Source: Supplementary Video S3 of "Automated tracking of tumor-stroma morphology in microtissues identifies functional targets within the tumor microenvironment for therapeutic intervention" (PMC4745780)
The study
The authors grow human prostate cancer cells together with cancer-associated fibroblasts (CAFs) in 3D extracellular matrix, film them live for up to weeks, and build automated image analysis to measure both cell types with and without inhibitors.

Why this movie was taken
It illustrates the fibroblast segmentation step. GFP-expressing PF179T CAFs (green) are co-cultured with LNCaP tumour cells. Left: green fluorescence after frame-by-frame stabilization; right: the binary mask from local adaptive thresholding (white = pixels called fibroblast). The caption mentions phase contrast for LNCaP, but no phase-contrast image is evident in the two supplied frames. Imaged on an Incucyte FLR; the methods give one image per well per hour, and co-cultures were typically followed for 14 days. The matrix (Matrigel, collagen or a mixture) is not stated, nor is any drug treatment. No clock or scale bar is visible.

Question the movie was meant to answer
How do the number, shape, area and position of the fluorescent fibroblasts behave over the culture, and how well does the mask follow them?

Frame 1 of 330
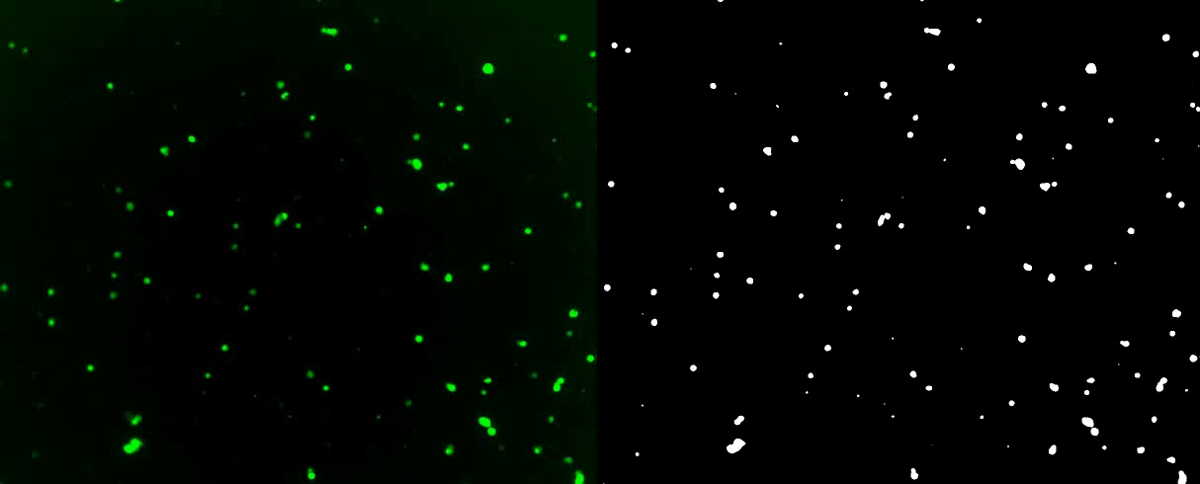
This co-culture pairs LNCaP prostate tumour cells with PF179T cancer-associated fibroblasts in a 3D matrix; only the fibroblasts carry GFP, so the tumour cells are present but unseen. Fibroblasts in other 3D cultures grip matrix fibres through integrins, extend actin- and microtubule-supported protrusions, and pull with actomyosin, which lets them migrate, remodel the matrix and gather around tumour cells. The movie will test how their number, shape, area and position change over roughly two weeks, and whether the mask keeps up.

At the start the fibroblasts are rounded and mostly solitary, scattered as compact GFP-filled bodies with no resolvable protrusions. This fits cells recently detached and embedded, whose cortical tension still holds them round before adhesions mature, though thin extensions could be too faint to see at this magnification. A few sit as doublets or small clumps, probably from incomplete dissociation or chance settling, since a single frame cannot show migration together. GFP brightness differs between cells, reflecting unequal expression, cell size or depth out of focus. The mask recovers both bright and many dim cells but discards that difference and fuses touching neighbours, so its object count may understate cell number, while its tiniest specks may be debris or cell fragments.

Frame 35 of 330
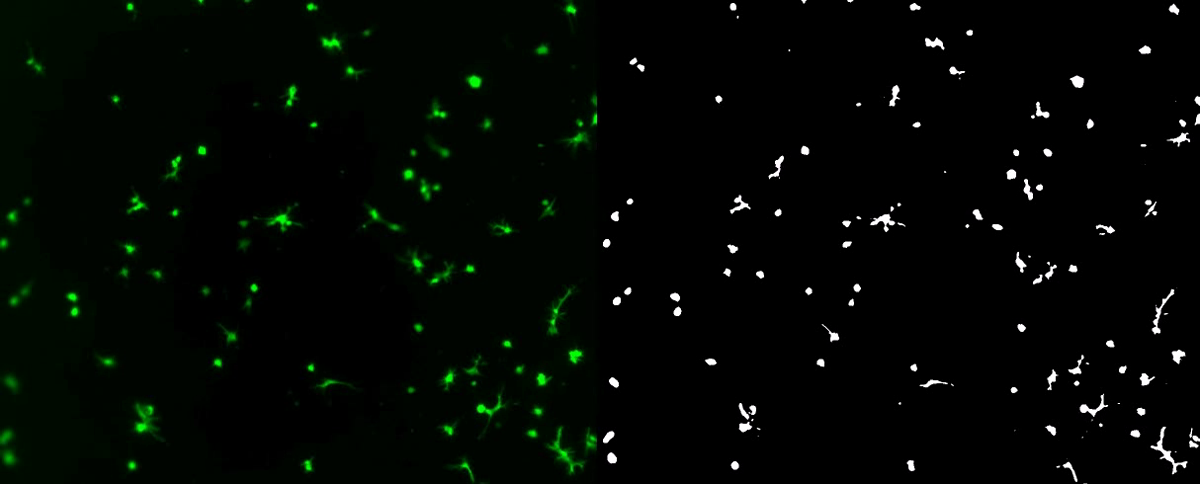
The fibroblasts are leaving their rounded state and spreading into the matrix, probably because maturing integrin adhesions now let actin-driven protrusions hold. Over roughly 34 hours (if every hourly image was kept), most stay round until about frame 12. The first short processes then lengthen into spindle and branched shapes. Onset is uneven, perhaps from differing adhesion or local matrix. The two neighbouring clumps at lower left first draw together into one compact mass by about frames 20–28, and only then put out arms.

Cells around the whole periphery, including round ones, also shift toward a nearly stationary centre, and new cells enter at the left edge. In the phase-contrast movie of this same field, unlabelled tumour cells converge with them, by about 7% of their spacing. Passive carriage by a shrinking or settling gel therefore explains this best; fibroblast traction may contribute but is not shown. One left-hand pair halves its spacing, more than the general convergence, suggesting local pulling or migration.

The mask captures thick branches but cuts some dim processes, splitting single elongated cells. Its count can therefore err upward as well as down, so it is weak evidence for proliferation.

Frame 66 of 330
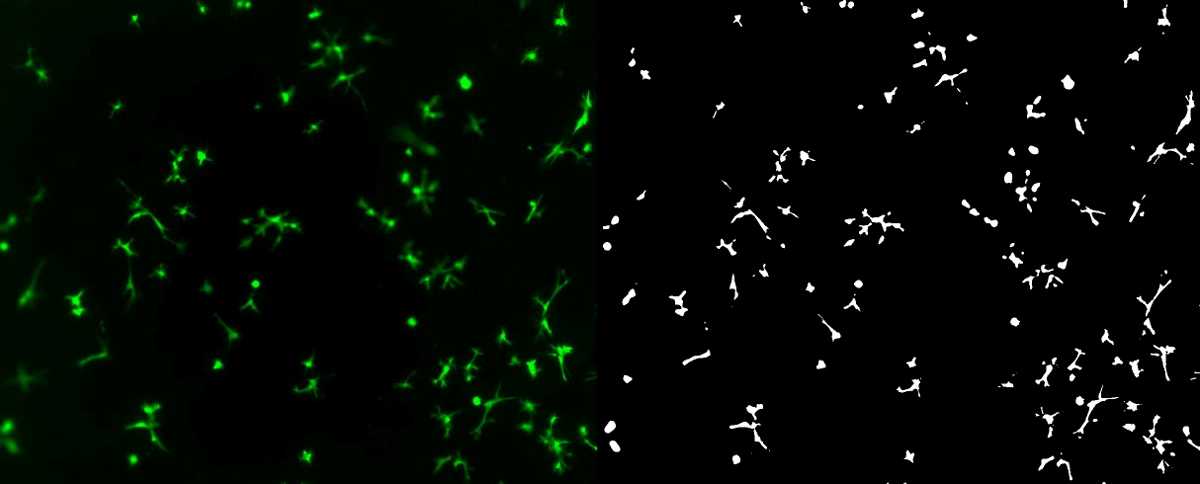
The fibroblasts have moved from first spreading to active shape remodelling, with most now spindle-shaped or branched. Late starters join in: the left-hand round pair turns irregular by about frame 45 and clearly spiky by 56, while a few cells stay round throughout, perhaps poorly attached or unhealthy.

The arms are not permanent. One right-hand cell passes from branched to L-shaped to a short rod and then an X while moving little, and a long spindle near the bottom shortens around frames 51–56 as its body shifts toward a neighbour. This suggests repeated matrix probing, with actin-driven extension and actomyosin retraction. The central and upper clumps splay outward, probably as members spread or crawl apart; division cannot be excluded.

Round cells still shift slightly inward, consistent with continuing gel contraction.

The mask breaks the central cluster into fragments and misses much of the dim, blurred cells, so more objects need not mean more fibroblasts.

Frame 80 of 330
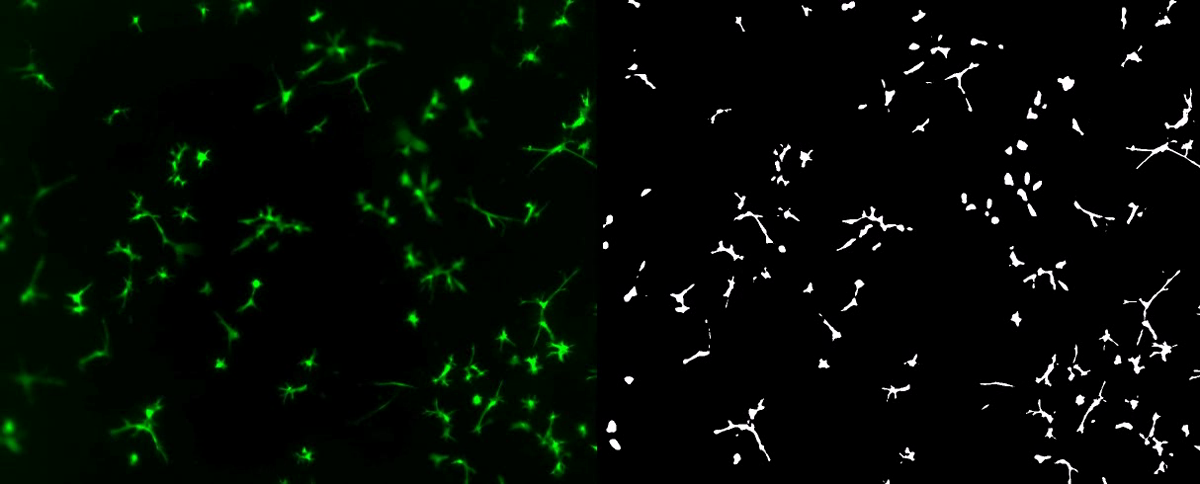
The fibroblasts have entered a phase of long-range extension, holding the cell body nearly still while sending out thin arms. The right-edge branched cell steadily lengthens opposed processes until they span several body widths. The former X-shaped cell stretches into a curved, forked spindle by about frames 71–75, its tip nearing a neighbour. This suggests anchored cells pulling themselves taut along matrix fibres, probably with microtubules supporting the long arms.

Extension is not universal. A long branched cell in the lower-right group loses its outer arm and becomes a short spindle, so retraction continues alongside. Two formerly round cells near the centre turn spiky, showing that spreading is still recruiting late starters. A thin spindle emerges left of the lower-right group, perhaps migrating or elongating into focus.

Round cells now barely shift, so the inward gel movement has slowed.

The mask first renders the upper branched cell's new arm as specks, then joins it by frame 80: object number falls without any cell being lost.

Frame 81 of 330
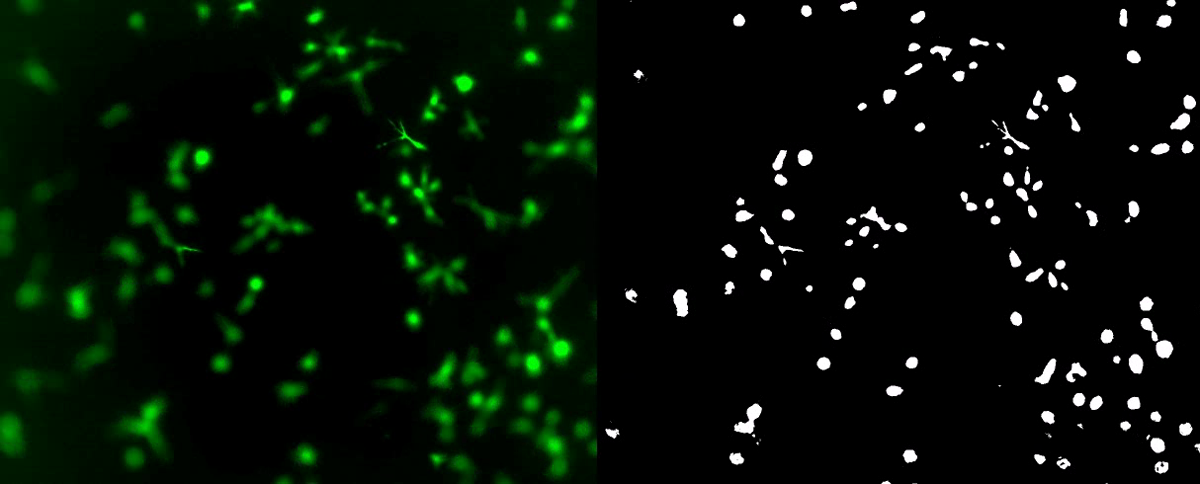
The fibroblasts probably did not change shape in this hour. The focal plane moved to another depth, so the apparent rounding is optical. Real collective retraction would shorten arms and shift cell bodies, yet the bodies keep their positions and the right-hand branched cells still show their long arms as wide, faint bands.

The shift does reveal biology: two fibroblasts that were hazy patches, one above the central-right cluster and one beside the left branched cell, now show sharp, fine forked processes. Fibroblasts are therefore spreading at more than one depth, as expected when cells embedded throughout a matrix can form adhesions on all sides. Whether this layer is higher or lower cannot be told.

This corrects my earlier readings: some dim "round" cells and late starters may have been spread cells out of focus.

The mask turns most branched cells into smooth blobs or drops their arms, so this frame's shape and area values should not be read as a fibroblast response.

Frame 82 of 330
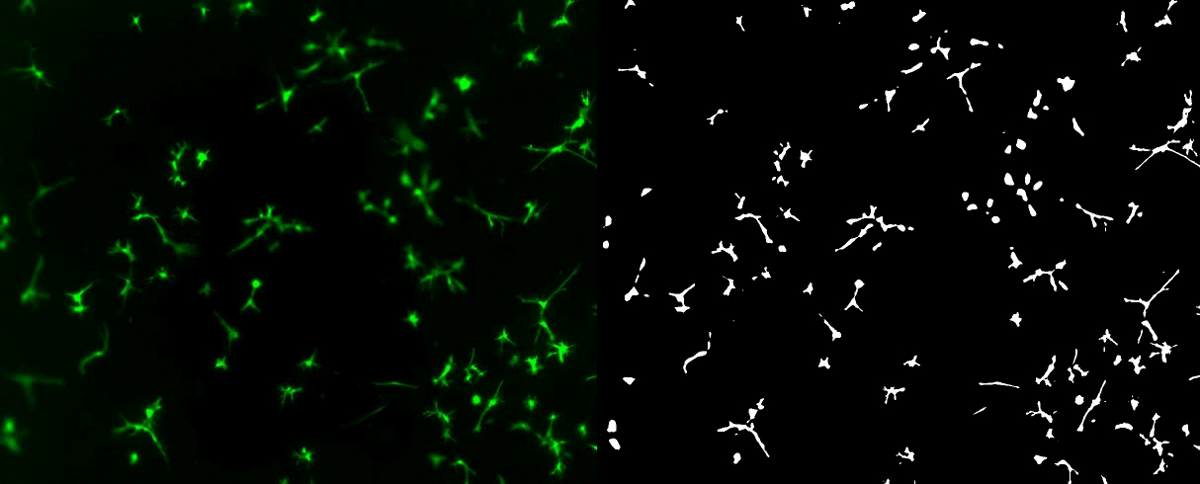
The fibroblasts made no sudden shape change. Their long arms reappear in the same places within one hourly image, too coordinated for biological retraction and regrowth, so the focal plane has returned and the earlier optical explanation holds. The two finely forked structures sharp an hour ago blur again, confirming that fibroblasts occupy different depths. The left one now looks continuous with its branched neighbour's arm, so it may be one cell reaching through the matrix or two in contact.

With focus restored, the population is clearly well spread: lower-right cells that looked like smooth discs are stars with several short spikes, spindles or branched forms. Multiple spikes suggest that many cells still probe in several directions, with actin-rich protrusions, rather than committing to one axis. At least one nearby cell remains compact and round, so spreading is still uneven.

The mask regains most branches, yet still splits the blurred central-right cluster into ovals; the jump in its shape measures is therefore not a fibroblast response.

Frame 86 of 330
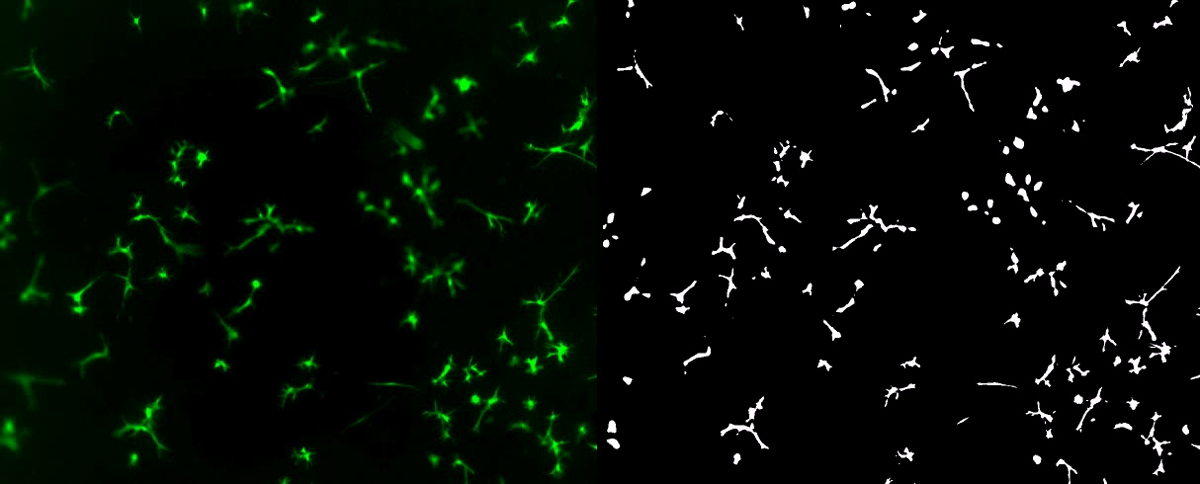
The fibroblasts keep remodelling individually with little displacement of their bodies. The forked cell below centre swaps its two lower branches for one curved tail. The upper branched cell left of the midline lengthens an upward arm and becomes arched, while the hooked cell at lower left loses its upright arm. These changes begin by frame 84 and persist with focus restored at 86, so they are probably real: actin-driven extension with actomyosin retraction, letting anchored cells try new directions. The large right-hand branched cell keeps its long arms, suggesting firmer adhesion.

The apparent mass rounding at frame 85 is defocus again. A smaller shift at 84 sharpens left-edge cells into branched and T-shaped forms while blurring the central-right cluster; at 85 that cluster sharpens instead. Those groups therefore probably lie on opposite sides of the usual focal plane, through gel depth or tilt.

The mask gains left-edge arms at 84, then loses them, so its local area and shape values follow depth as well as cell behaviour.

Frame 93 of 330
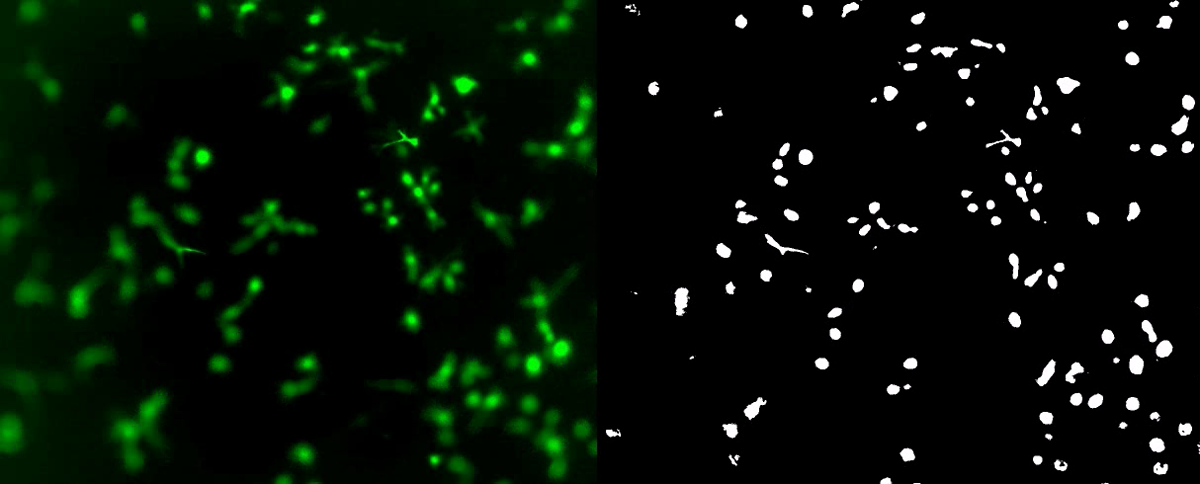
Until frame 92 the fibroblasts keep reshaping their arms while their bodies stay largely in place. The branched cell to the right of the central-right cluster lengthens its lower arm as its long opposite arm shortens. On the left, a short-armed cell reaches toward its branched neighbour by about frame 88 and keeps that arm. These changes build over several images, which fits actin-driven extension balanced by actomyosin retraction, and perhaps the second cell is pulling along a shared matrix fibre. The large right-hand cell still holds its long arm, so some protrusions are stable for many hours.

The sudden rounding at frame 93 is defocus again. The same two thin, forked structures that sharpened at frame 81 return, so spread fibroblasts persist at that other depth. The left one lies at the end of its neighbour's blurred arm, still compatible with one slanting cell or two touching.

The mask reduces most cells to ovals and loses several on the left, which is neither retraction nor death.

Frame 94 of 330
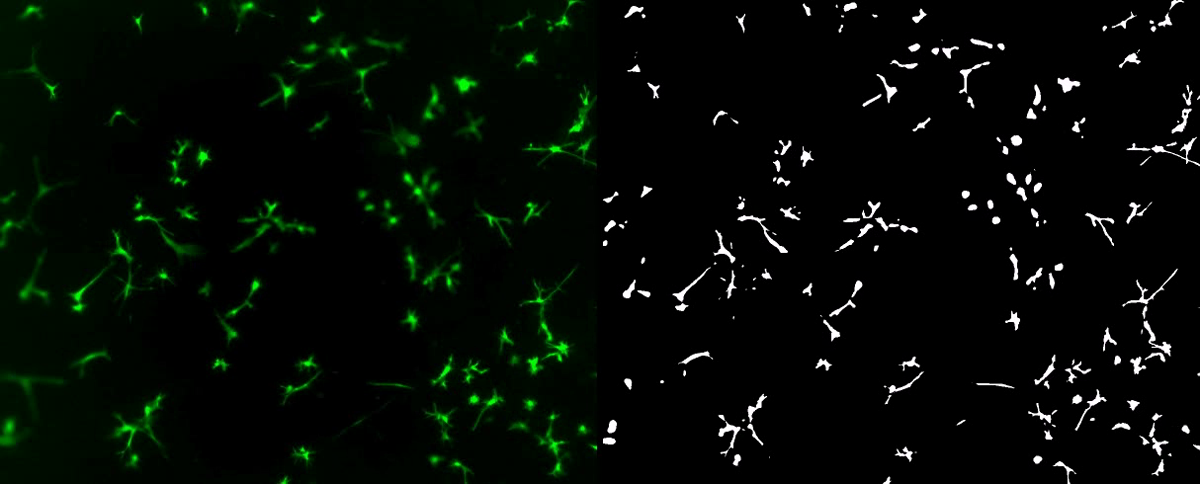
The fibroblasts did not regrow their arms in this hour. The focal plane moved back, and the bodies and the formerly blurred arms lie where they were, so well-spread cells persisted throughout. The left-edge cells sharpen into branched and T-shaped forms while the central-right cluster and both finely forked structures blur. This repeats the frame 84 pattern and strengthens the case that these groups sit at different depths.

Sharper focus shows how varied the spreading is. The large right-hand cell holds several thin arms, one very long and another running down toward a short spindle, either touching it or overlapping it in projection. Just below, two bright discs prove to be a many-spiked star and a compact, lobed cell. Stable long arms probably mark firm matrix anchorage, and short spikes continued actin-driven probing.

The mask regains left-edge cells and fine arms, but leaves the central-right cluster as separate ovals, so its jump in objects and elongation is not fibroblast growth.

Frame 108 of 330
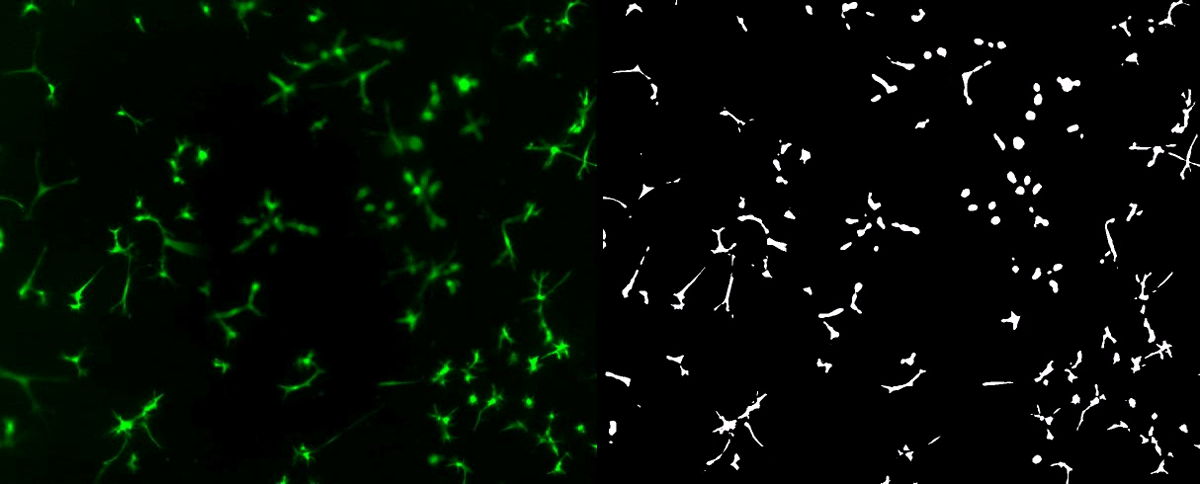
The fibroblasts keep redirecting their arms while most bodies stay near where they were, so this is still largely anchored remodelling rather than wholesale migration. Right of the central-right cluster, the branched cell reaches toward its upper neighbour by about frame 99. By 103–104 it has lost its opposite arm and become a bent spindle, probably because protrusions that hold win out while actomyosin withdraws the others. The two cells now touch or overlap in projection.

On the left, the star-shaped cell just below a branched neighbour drops most of its side arms and stretches into a long vertical body by frames 99–101, still joined to that neighbour by a thread; its lower end then forks, suggesting renewed probing. Nearby, an elongated cell shortens into a compact forked form, so extension and retraction coexist. The large right-hand cell adds a forked upright arm by 101 while keeping its long diagonal one.

At 108 the left-edge arms sharpen while the central-right and upper groups blur, again a depth effect. The mask follows the long left-hand cell but turns those groups into ovals and misses most of a faint, very long process near the bottom.

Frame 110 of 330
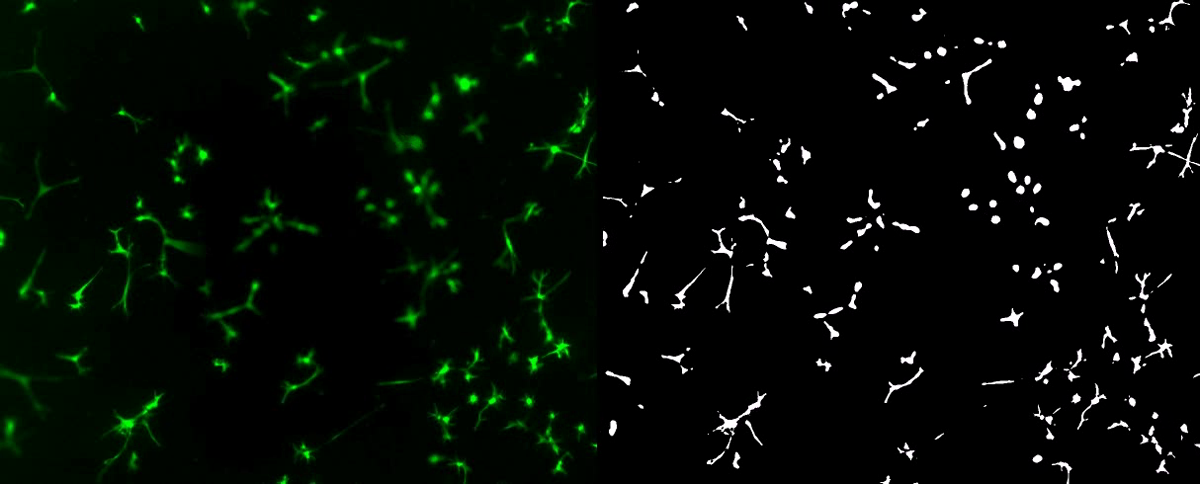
The fibroblasts hold their spread shapes over these two hours. The apparent rounding at frame 109 is another focal shift, since bodies stay in place and at 110 the same spikes, forks and long arms return, including the long left-hand cell stretched below its branched neighbour. Such persistence suggests that integrin-based adhesions keep most arms anchored for hours. One small change may be real: the curved cell below centre points its tail more steeply downward.

The other depth is informative. Several small bodies beside the central-right cluster stay compact even when sharper, so at least some poorly spread cells are not merely blurred. The left structure seen as forked at frames 81 and 93 now appears as one straight, tapered process continuing its neighbour's arm. It may have lost a branch, and a single slanting cell looks more likely, though contact between two cells remains possible.

The mask's loss of left-hand cells and arms at 109, then their recovery, tracks focus rather than death or regrowth.

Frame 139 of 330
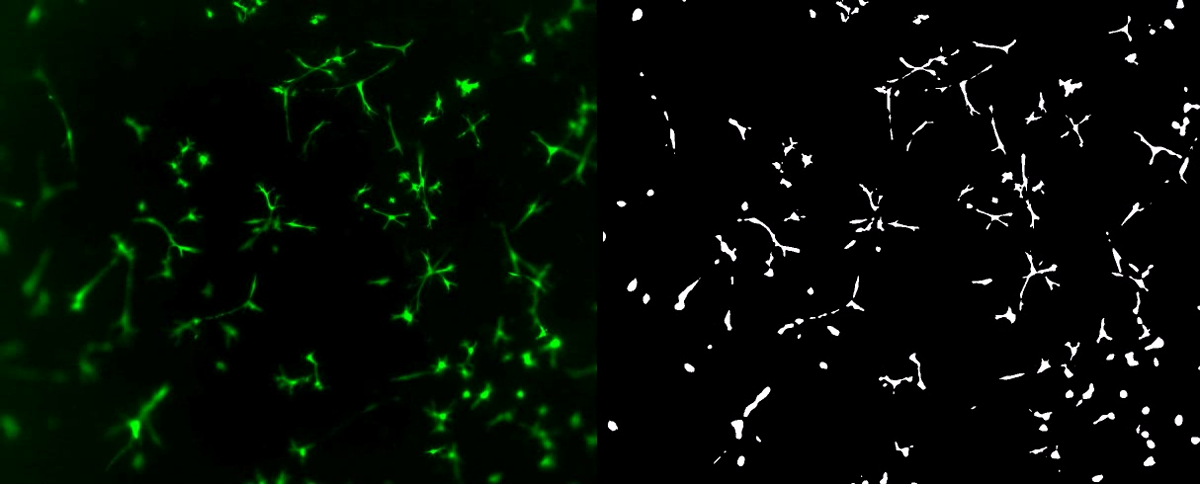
Some fibroblasts now shift their bodies as well as their arms. At upper left, a compact cell beside a branched neighbour stretches into a thin spindle by frame 115 and glides away from it until about 120–125, then slows. This is probably mesenchymal-type migration, with new adhesions at the front and actomyosin pulling the body along a matrix track. On the right, the spindle lengthens by frame 120 toward the branched cell below, forming a chain in projection. Left of centre, a forked cell trades short arms for a long, thin process, spiky at its far end.

By 139 the focal plane favours the centre and blurs the left edge. One compact body beside the central-right cluster now shows fine branches, so late spreading probably continues. The left arch and its forked process appear separate at 120–125 but continuous at 139, which weakens my single-cell reading; intermittent contact is plausible.

The mask gains central branches, breaks the long process into dashes and drops left-hand arms.

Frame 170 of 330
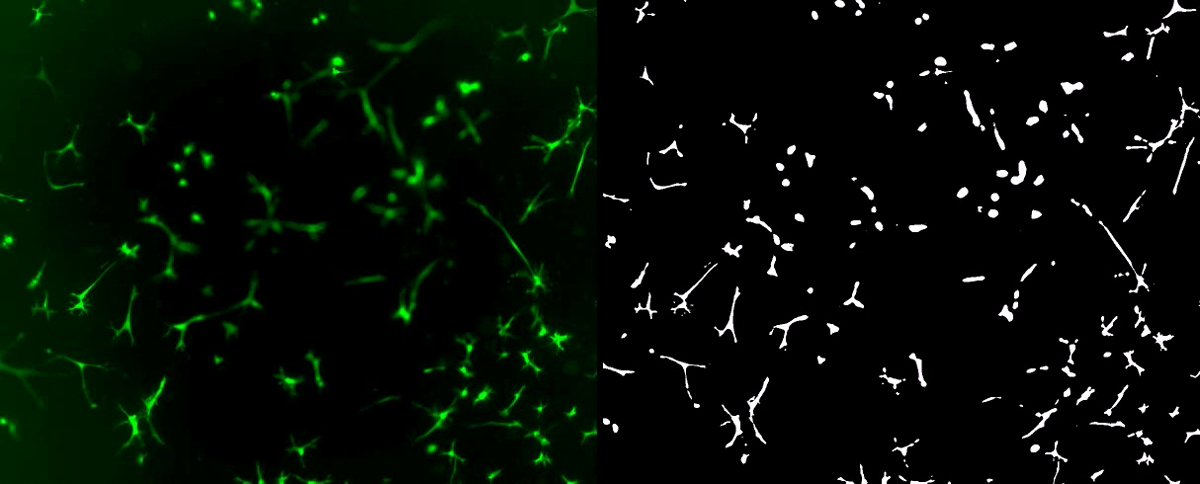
The fibroblasts are refining and partly dismantling their long-range links. By frame 144 the focal plane favours the left and right edges and blurs the centre, so the central rounding is not biological. In the sharp regions, arms are lost gradually. The lower-left branched cell's arm, which nearly met the forked cell above at 144–149, shortens by 155. The thread between the upper-left spindle and a dim star-shaped cell fades, and by 170 the spindle is forked, one arm meeting a hooked neighbour. The long left-hand cell loses its thread to the spiky cell above around 155 and stands alone, forked at its lower end. Actomyosin retraction after adhesions release would explain all three.

Other links persist: a straight process keeps joining two spiky ends on the left, and a right-hand diagonal arm lengthens by 149 and holds, suggesting firm anchorage. Between 160 and 165 the branched cell right of centre becomes an arc, probably a real retraction.

The mask follows the edges well but breaks the centre into ovals.

